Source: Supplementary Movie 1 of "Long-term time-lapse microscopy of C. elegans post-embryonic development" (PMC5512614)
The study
The authors confine single C. elegans in small polyacrylamide hydrogel chambers filled with bacteria as food, and use fast image acquisition to follow unrestrained, feeding animals at high magnification without immobilising them.

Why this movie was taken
It is part of the basic test of the chambers. One egg was loaded with E. coli OP50 bacteria into a chamber of 250 x 250 x 20 µm, sealed under a coverslip and kept at 22 °C. It is a single greyscale panel, apparently transmitted light (red LED in the methods), with no fluorescent marker shown; the strain is not stated for this movie. The printed clock gives hours relative to hatching, from -1 h to 44 h. The paper states one acquisition every 20 min; the movie has 275 frames, more than that interval would give, so the exact time per frame is unsure. Scale bar 100 µm.

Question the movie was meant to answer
What happens to the growth, development and movement of an animal kept in such a chamber, and when do any visible changes occur?

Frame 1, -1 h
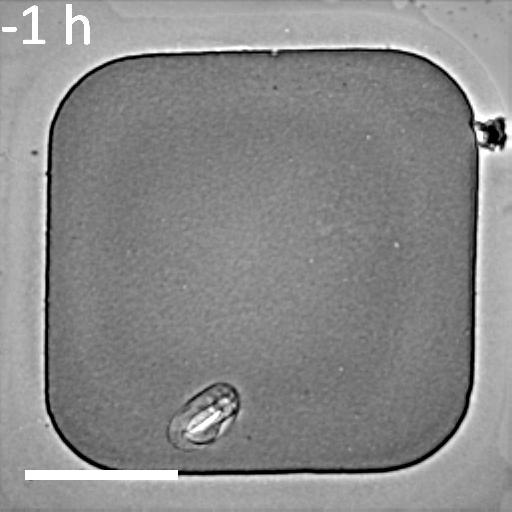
A single *C. elegans* embryo is about to hatch into a sealed chamber that holds all its food. A hatchling normally feeds by pumping bacteria through its muscular pharynx into the gut, and its body-wall muscles bend it in dorsoventral waves. It grows through four larval stages, L1 to L4, each ending in a moult in which the epidermis makes a new cuticle and the old one is shed. Around each moult, pumping and locomotion pause (lethargus). At about 22 °C, adulthood usually comes within two days of hatching. The experiment asks whether confinement and a finite supply of *E. coli* OP50 still allow that growth and movement, and when either falters.

At -1 h the embryo has probably finished elongating: a full-length worm lies folded inside an intact eggshell about 55 µm long, with clear space at one end. In other work, contraction of the epidermis and then of the body-wall muscles draws the embryo out about fourfold before hatching (PMC11189629), so both tissues must already work, and the organs are probably nearly complete. One frame cannot show whether it is twitching or pumping. The fine, even texture filling the chamber is probably the dense bacterial lawn, still ungrazed and without tracks, as expected before any larva has fed, so it gives a baseline for later depletion.

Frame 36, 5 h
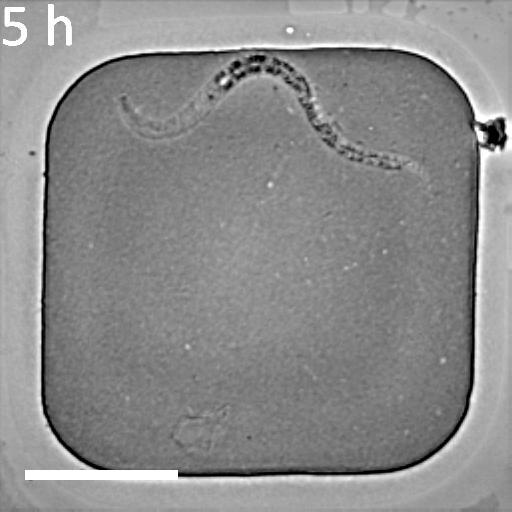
The embryo hatches and becomes an early L1, crawling through the food and apparently feeding. In the last views before hatching it shifts its folds inside the shell from one view to the next, so its muscles are already working. By 0 h it has left the shell, which stays behind as a torn, collapsing husk. The larva then lies elsewhere in the chamber in nearly every view, about ten minutes apart by the printed clock, bent in shallow S-shaped waves. Its motor circuit and body-wall muscles therefore work without visible hindrance from the walls.

The clearest change is in the intestine. Its cells are pale and finely grained at hatching, but by 3–5 h they form two rows of dark granules flanking the lumen, behind the clear pharyngeal region. These are probably lipid droplets and lysosome-related gut granules, filling as digested bacteria are absorbed; focus affects contrast, but the trend runs through many views. Pumping itself is not resolved, though at 4 h a line of bright specks trails from the tail and may be expelled waste.

The midbody looks somewhat thicker, though any lengthening is hard to judge. The lawn remains nearly uniform, so one small larva has barely dented its supply. No moult is visible yet.

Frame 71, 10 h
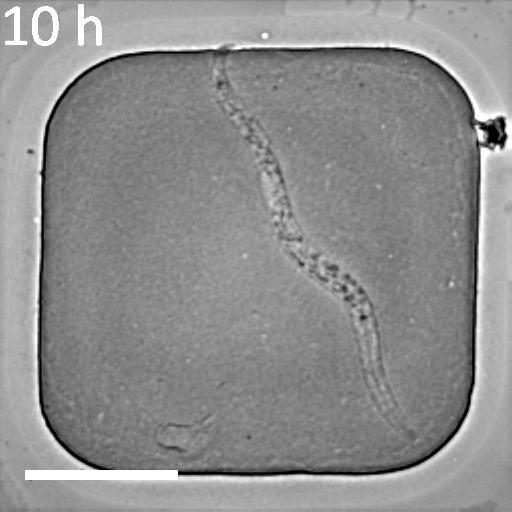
The larva grows through L1 and then quietens, probably entering its first lethargus. Until about 9 h it is vigorous, turning, crossing the chamber and running along walls between views. Traced along the midline, its body goes from roughly 260–270 µm at 6 h to nearly 300 µm by 7–10 h, although the faint tail tip limits precision. Most somatic cells are already present at hatching, so this lengthening probably comes largely from cell enlargement, notably of the epidermis and gut, fuelled by digested bacteria.

From about 9.5 h to a little after 10 h its trunk stays along the same wall for nearly an hour, sliding only slightly while the head swings. This is the first time its position repeats over so many views. It then moves off slowly across the chamber.

The intestinal cells keep two strongly contrasted granule rows from 6 to 9 h, then pale steadily through 10 h, when the dark area of the gut falls to about half. Lethargus normally stops pumping, so the gut is probably emptying and perhaps spending stores, although focus could add to the change. The lawn still looks continuous, so food shortage is an unlikely cause. No shed cuticle is visible yet.

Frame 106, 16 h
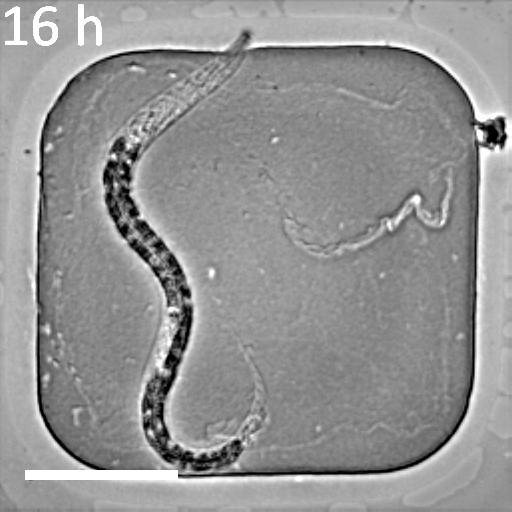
The larva completes its first moult and grows through what is probably L2. At the start of hour 11 a thin, worm-shaped cuticle lies free, stretched from the wall into the lawn; it crumples by 14–16 h, probably as the animal brushes past. The pale gut and reduced movement before it fit L1 lethargus, when pumping normally stops. Soon after shedding, the gut lumen shines just behind the pharynx and specks trail from the tail, probably swallowed and then expelled material as feeding resumes.

Freed of the old cuticle, the body lengthens from about 300 to roughly 430–450 µm and thickens. The intestinal cells become densely granular from 11 to 16 h, consistent with resumed feeding and storage of nutrients as lipid and in gut granules. Beside them, by 15–16 h, a clear midbody patch pushes the gut aside: probably the growing gonad primordium.

The larva takes a new position and bend in almost every view, and faint tracks now score the lawn. Food remains widespread, and no second shed cuticle is visible.

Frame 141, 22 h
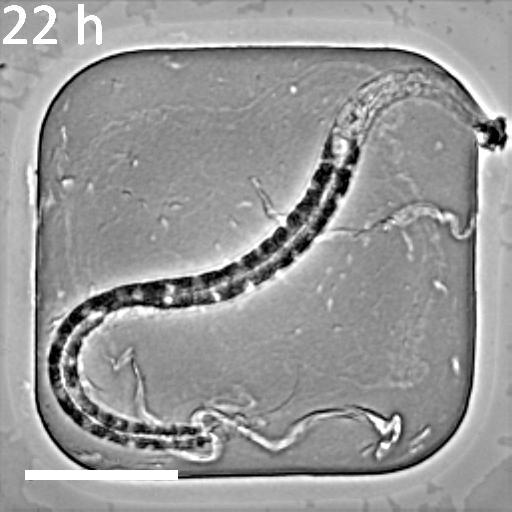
The larva completes its second moult and resumes growth, probably as an L3. From late in hour 17 a thin clear sheath stands off its head and tail, so the old cuticle is loosening. It first lies free midway through hour 18, looped beside the animal and along the wall, about seven and a half hours after the first. The larva changes place in almost every ten-minute view through this moult, so any lethargus was brief or broken by bouts of movement.

The intestinal cells begin to pale late in hour 17, lose much of their dark granularity at 18–19 h, then regain dense paired rows around a distinct lumen by 20–22 h. The same paling around the first moult suggests a real cycle: food intake probably stops, stores are partly spent on the new cuticle, and feeding then refills the gut. Focus could still contribute. Right after shedding, the lumen shines behind the pharynx, and by 19 h bright beads trail from the tail, probably expelled waste as the gut works again.

Between 16 and 22 h, the distance from head to the rear of the gut rises from roughly 385 to 500 µm, and the body thickens. Small bright flecks accumulate in the lawn, possibly waste or clumped bacteria, but food remains widespread.

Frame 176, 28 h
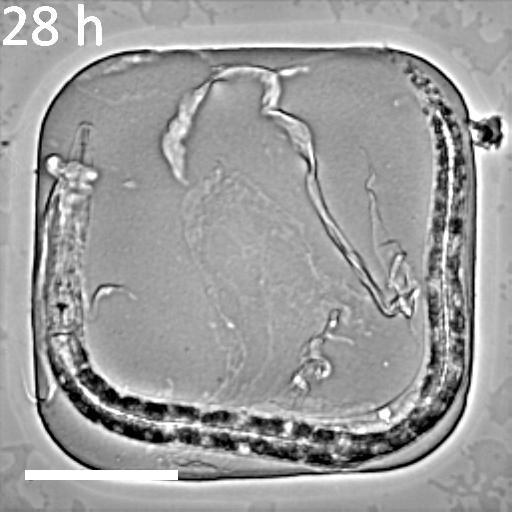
The larva passes through its third lethargus and moult and enters L4. Its intestinal cells are densely granular at 23–24 h, then pale and turn patchy from late in hour 24. Over the same time its body lies along the same walls for about 40 minutes, shifting only slightly, then advances around the chamber in a few separate steps. This fits lethargus, with movement in bouts.

Late in hour 25 the loosened cuticle stands off the rear body as a clear tube, and the worm slides forward out of it. By 26 h the empty tube lies behind it and is soon crumpled, about seven hours after the second moult. From then on the animal changes place freely.

The gut regains dark granules by 28 h, a third cycle supporting paused feeding and partly spent stores, then refilling. The grinder is distinct in the pharyngeal terminal bulb, but pumping is unresolved.

The distance from head to rear gut reaches roughly 600–650 µm. The body now curves along several walls, so confinement probably shapes its posture without visibly stopping growth. A clear ventral midbody strip is probably the expanding gonad, and the bright spot beside it possibly the forming vulva. Food does not look exhausted.

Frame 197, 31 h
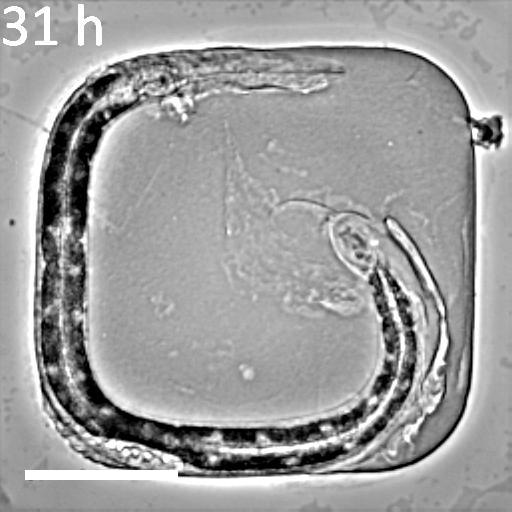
The animal is now a feeding L4, putting on both length and girth. It changes direction repeatedly and drags the old cuticles around the chamber. Apart from one pair of unchanged views at 28 h, probably a brief rest, it shows no sustained quiescence. At 29 and 30 h its head presses past the chamber edge, probably deforming the soft gel or slipping beneath the coverslip. It is back inside by 31 h, so the walls constrain an active animal rather than stop it.

Its intestinal cells stay packed with dark granules beside a distinct lumen, which fits sustained absorption and storage after the third moult. The head-to-rear-gut distance rises from roughly 610–650 to 665–690 µm, and the body thickens noticeably.

At midbody, the clear strip and spot give way to a larger, vesicular-looking patch that travels with the animal and displaces the gut. This is probably the enlarging gonad, with uterus and vulva forming nearby, as normally occurs in L4, although their cells are unresolved and trapped cuticle may add to the texture. No fourth shed cuticle appears, and food is not obviously exhausted.

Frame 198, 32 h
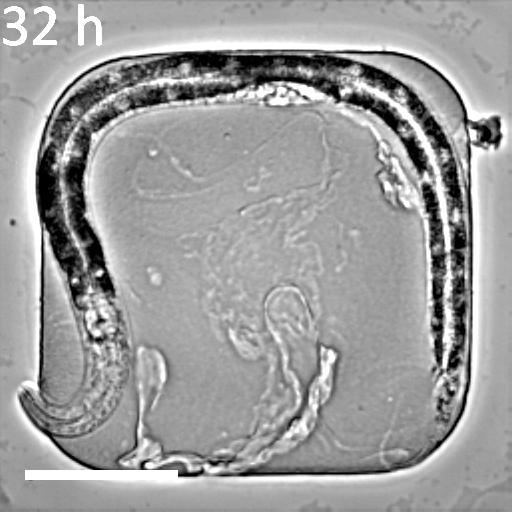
The L4 is still active and well nourished: within about ten minutes it has made a U-turn, so its head now points the opposite way around the chamber, and it has swept most of its old cuticles against another wall. Lethargus has therefore probably not begun. Its head again pushes slightly beyond the chamber edge, which suggests its muscles can deform the gel or work into a gap.

The intestinal cells remain densely granular on both sides of a clear lumen, without the paling that accompanied earlier moults. In the better-exposed pharynx, the grinder shows as a dark spot within the bright terminal bulb, but one view cannot show pumping.

The vesicular midbody patch keeps its place beside the indented gut after the turn, now clear of most loose cuticle. This strengthens the reading of developing uterus and vulva, rather than trapped debris. The head-to-rear-gut distance is unchanged within tracing error, as expected over so short a time; food is not visibly exhausted.

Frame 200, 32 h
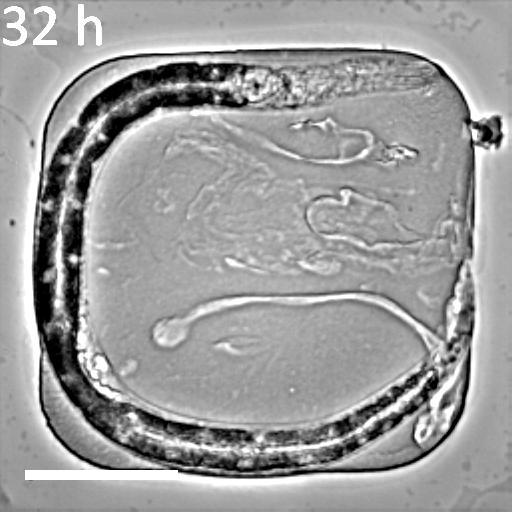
The L4 animal is still fully mobile: within about twenty minutes it runs along the walls and makes at least one U-turn, ending with its head pointing the opposite way around the chamber. Activity this frequent argues against the onset of lethargus. The intestinal cells stay packed with dark granules beside an open lumen, and no fresh cuticle appears; the long strands are probably earlier moults pulled into new positions.

The vesicular midbody patch, probably uterus and vulva, marks the ventral side. Midway through the interval it lies against the wall, on the outside of the body's curve, although the animal still faces the same way around. It has therefore probably rolled onto its other side, which suggests that the shallow chamber still leaves room to roll. The later U-turn brings the patch inward again, and it still indents the gut.

The head is back inside, while the flank bulges the wall slightly, favouring soft gel that yields to the body. Head-to-rear-gut distance shows no measurable growth, and food is not visibly exhausted.

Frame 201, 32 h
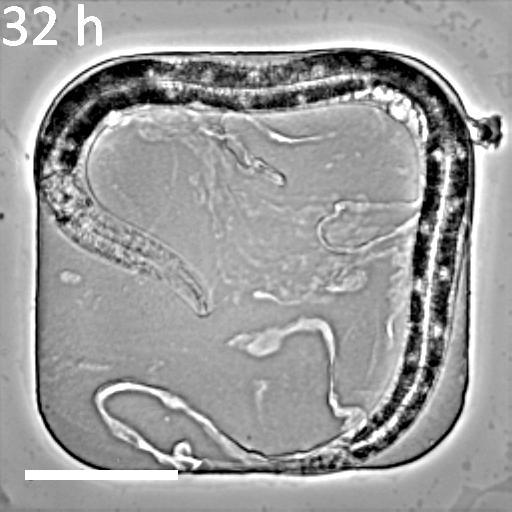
The L4 animal reverses direction yet again, and its belly again faces the chamber centre. Its head earlier pointed clockwise around the walls, and the body now lies so that it points counterclockwise. A flat U-turn alone would have put the vesicular ventral patch, probably uterus and vulva, on the outer side. The worm has therefore probably also rolled about its long axis, a second sign that the chamber leaves room for this. Body-wall muscles normally bend a worm dorsoventrally, so once rolled onto its other side it can still crawl in the same plane.

The head has left the wall and bends freely into the bacteria, which fits foraging rather than lethargus. Dense granules still fill the intestinal cells beside the lumen, with no premoult paling. The grinder remains visible in the terminal bulb, though pumping cannot be judged. Head-to-rear-gut distance is unchanged within tracing error, no new cuticle is evident, and food is not visibly exhausted.

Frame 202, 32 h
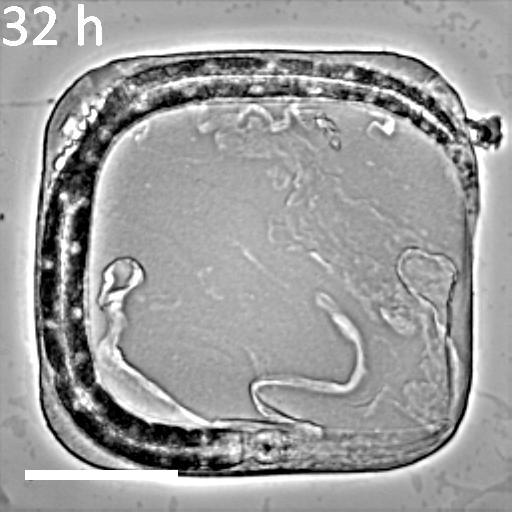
The L4 animal has moved on around the chamber, so it is still active rather than quiescent, and it has also rolled over again. Its head still points the same way around the walls, but the pharynx-gut junction now lies roughly a quarter of the perimeter further along, and the vesicular ventral patch, probably uterus and vulva, has moved from the inside of the body's curve to the outside. Turning flat cannot swap the sides while keeping the heading, so the worm must have rotated about its long axis at some point. The path between the two views is not visible.

The head, which had been bending into the bacteria, now lies along a wall, and the old cuticles have again been dragged into new positions. Dense granules still flank an open gut lumen, without clear premoult paling. The grinder is sharper within the terminal bulb, probably through better focus. Head-to-rear-gut distance is unchanged within tracing error, and no fresh cuticle or obvious food exhaustion appears.

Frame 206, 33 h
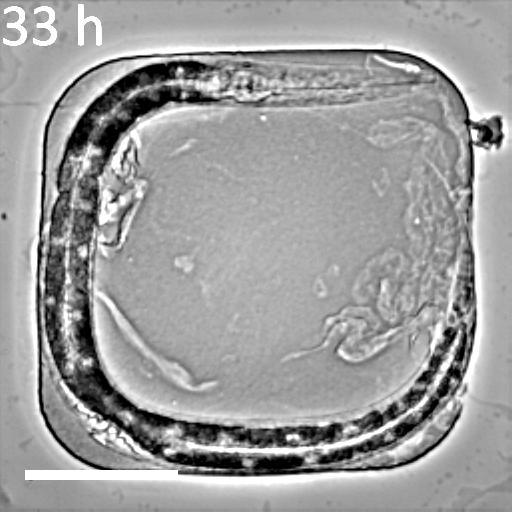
The L4 animal first travels vigorously and then nearly stops, a change that could mark the approach of its final lethargus. Early on it reverses heading, then folds into a tight U-turn, dragging the old cuticles with it. By the last two views, about ten minutes apart, the cuticles lie undisturbed and the body keeps almost the same course along the walls; only the head straightens and shifts forward slightly.

Even so, the vesicular ventral patch, probably uterus and vulva, passes from the inside to the outside of the body's curve in that last step. The worm has therefore rolled about its long axis almost in place. On standard plates such flips were noted only during lethargus, and may help to loosen the old cuticle (PMC4099128), so rolling does not argue against lethargus. This animal has also rolled while travelling, however, so a roll alone does not prove it.

The intestinal cells remain densely granular and no fresh cuticle appears. The grinder is less distinct, perhaps from remodelling before the moult, but the roll or focus could explain that. An ordinary pause remains possible, since one still pair of views is thin evidence.

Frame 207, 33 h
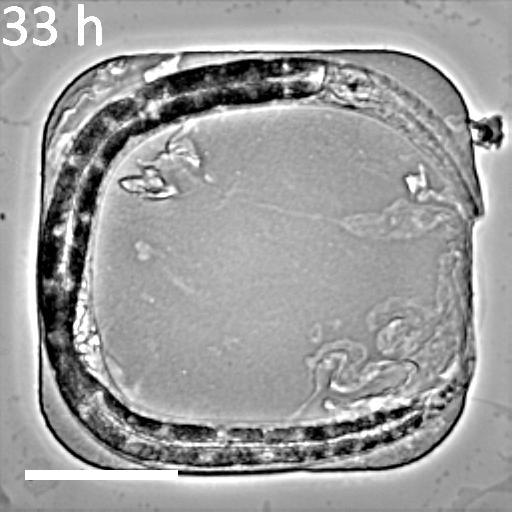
The L4 animal has moved on, but only a little, so reduced locomotion may be continuing. Keeping its heading, the worm has advanced about 65–75 µm in roughly ten minutes: the pharynx-gut junction and the vesicular ventral patch, probably uterus and vulva, shift along the walls by similar amounts. The whole body has therefore moved forward, probably by ordinary crawling, and loose cuticle has been displaced. This is far less than the half-circuits and U-turns it made in similar intervals within the past hour. One such step fits either a rest ending or early lethargus, which is broken by bouts of movement.

The ventral patch also passes from the outside to the inside of the body's curve, so the worm has rolled again, as worms do repeatedly in lethargus, although this one has also rolled while active. Its head now presses into the next wall, which yields slightly.

The grinder is clear again in the terminal bulb, so it has probably not yet been replaced and the earlier blur came from orientation or focus. Dense granules still fill the intestinal cells beside a lumen that looks open just behind the pharynx. Neither premoult paling nor a fresh cuticle is evident, and pumping remains unresolved.

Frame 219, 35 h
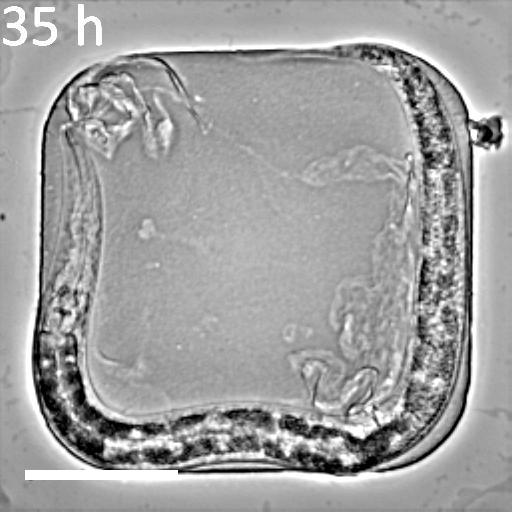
The L4 animal is in its final lethargus, preparing the moult to adulthood. For about an hour and a half from late in hour 33 it only shuffles back and forth over the same walls with one heading, and most loose cuticles stay almost where they were. Around 34–35 h its anterior body holds still through three views, about twenty minutes, while the tail shifts; it then backs away.

The grinder loses its dark spot late in hour 33, stays indistinct through hour 34 and reappears by 35 h. In other work the larval grinder is digested and an adult one built during this lethargus, while pumping stops (PMC7239488), so this fits replacement, although rolling or focus could hide it. The vesicular ventral patch shrinks to a narrow slit opening at the body surface by 35 h, probably the vulva, whose lumen normally collapses late in L4 (PMC4464634).

The worm keeps rolling. Paler, fine-grained tissue covers the anterior gut in some views and the posterior gut in others. These are probably the two gonad arms, which normally lie on opposite sides of the intestine, rather than depleted stores, since the exposed gut remains densely granular. Thin outlines beside the head may be loosening cuticle, but no fresh shed cuticle is visible.

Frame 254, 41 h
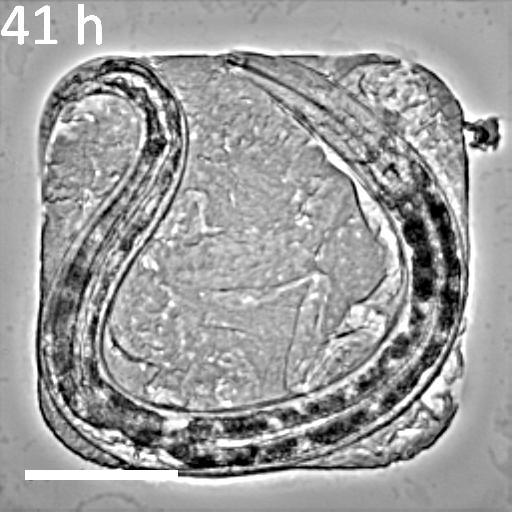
The animal completes its final moult and becomes a young adult that starts to use up its food supply. At 36 h it turns freely again, its rear body lies for two views inside a bright, emptying tube, and the large L4 cuticle is then dragged free and folded. Ecdysis therefore falls about ten and a half hours after the third. The gut looks paler around this moult too, though the enlarging gonad also hides part of it. Head-to-rear-gut length has since risen from roughly 690 to 770–800 µm.

The adult stays mobile, taking a new position in almost every view and repeatedly pushing its head past the chamber edge, well past it at 39 h.

The lawn still looks largely even between the cuticles through 38 h, begins to roughen at 39 h, then turns coarse and flecked by 40 h and broken throughout by 41 h, with clear gaps along the body. A large, feeding animal has probably eaten much of the bacteria, although clumping, waste and churning could contribute. The anterior gut remains densely granular, but the rear gut is thin and paler by 41 h. This may reflect spent stores or yolk production, though orientation could also explain it. No eggs are evident.

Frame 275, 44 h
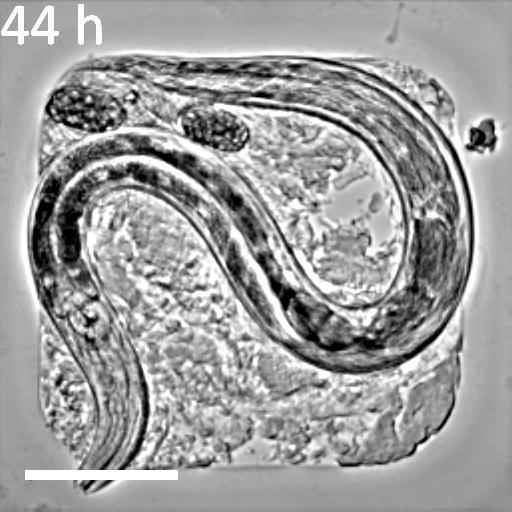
The animal becomes a reproducing adult, and because it was loaded alone it must be a self-fertile hermaphrodite. At 42 h a large oval, probably an oocyte or embryo, appears at midbody. By 43 h at least two ovals fill the uterus and push the dark gut aside, and later in that hour one egg lies free in the chamber. A second is out by the end, each roughly 50 µm long. Their contents look divided into many cells. In other work eggs spend two to three hours in the uterus and are laid at about the 30-cell stage (PMC10987095), so fertilisation probably began around 41 h. Contraction of vulval muscles normally expels them. Dark, blocky bodies at midbody are probably further embryos or oocytes.

Feeding probably still supports this: the anterior gut stays densely granular, and the worm keeps moving, pressing its head well past the wall. The lawn keeps breaking up: it grows steadily coarser through 42–43 h, and by 44 h it is clumped, with bare patches. The adult and its eggs therefore probably draw on a shrinking supply, although food is not gone and churning by the large body adds to the gaps.

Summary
The worm turns bacteria into body mass, replaces its cuticle at intervals as it enlarges, then diverts resources to eggs. The embryo, already folded into a worm at -1 h, hatches by 0 h and crawls in S-shaped bends. Shed cuticles place the first moult at 11 h, the second midway through hour 18, the third late in hour 25 and the fourth at 36 h. Intestinal cells fill with dark granules between moults and look paler around each moult, least clearly the fourth, where the gonad hides part of the gut; feeding probably pauses and stores are spent. Traced length rises from about 260–270 µm at 6 h (whole body) to about 770–800 µm at 41 h (head to rear gut only). The gonad probably becomes visible by 15–16 h. By 32 h a ventral patch suggests uterus and vulva, and it narrows to a slit at 35 h. Ovals fill the uterus by 43 h, and two eggs are free by 44 h. The bacterial lawn roughens from 39 h and is broken up by then.

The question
The movie answers the question clearly for growth and development, and in part for movement. This animal hatches, grows, passes through four moults and lays eggs within 44 h. Other work at 20 °C reports about 51 h from hatching to adulthood (PMC9047341), so 36 h at 22 °C gives no sign of delay, though those larvae were cultured differently. The strongest evidence is the views at 11, 18, 25 and 36 h (fresh cuticles) and 43–44 h (eggs). It changes position in most ten-minute views, except for three quieter spells just before moults: about 9.5–10.5 h, most of hour 24 into 25, and about 33–35 h, when the grinder also disappears and returns. These are probably lethargus; none is clear before the second moult. Speed and pumping are unresolved. Walls bend the body from about 20–22 h without stopping it. Food looks partly depleted by 44 h. One animal without an unconfined control cannot exclude slight stunting. A second confined animal, carrying a moulting reporter, also moulted and had egg-like ovals at midbody by 46 h, over a smoother lawn.

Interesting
The gut pales around the moults, then darkens again. Granule stores may fund cuticle synthesis while feeding stops. I am moderately sure, because focus and rolling also change contrast. A lipid-droplet reporter imaged through depth, alongside a moulting reporter and feeding-arrested controls, would test this.

The late L4 repeatedly swaps its ventral patch between the inside and outside of the body's curve, while travelling at 32 h and then almost in place at 33–35 h. Rolling is fairly certain; its purpose is not. The later rolls fit the lethargus flips thought to loosen cuticle (PMC4099128), but the earlier ones may be a response to confinement. Faster imaging across all stages, in larger chambers and in moulting mutants, would separate these.

In the adult, the rear gut looks thin and pale while the anterior gut stays granular (41–44 h). The rear cells may have exported more yolk, or eggs may be squeezing them. My confidence is low. A tagged vitellogenin with lipid imaging, compared in germline-less animals and under renewed food, would help.

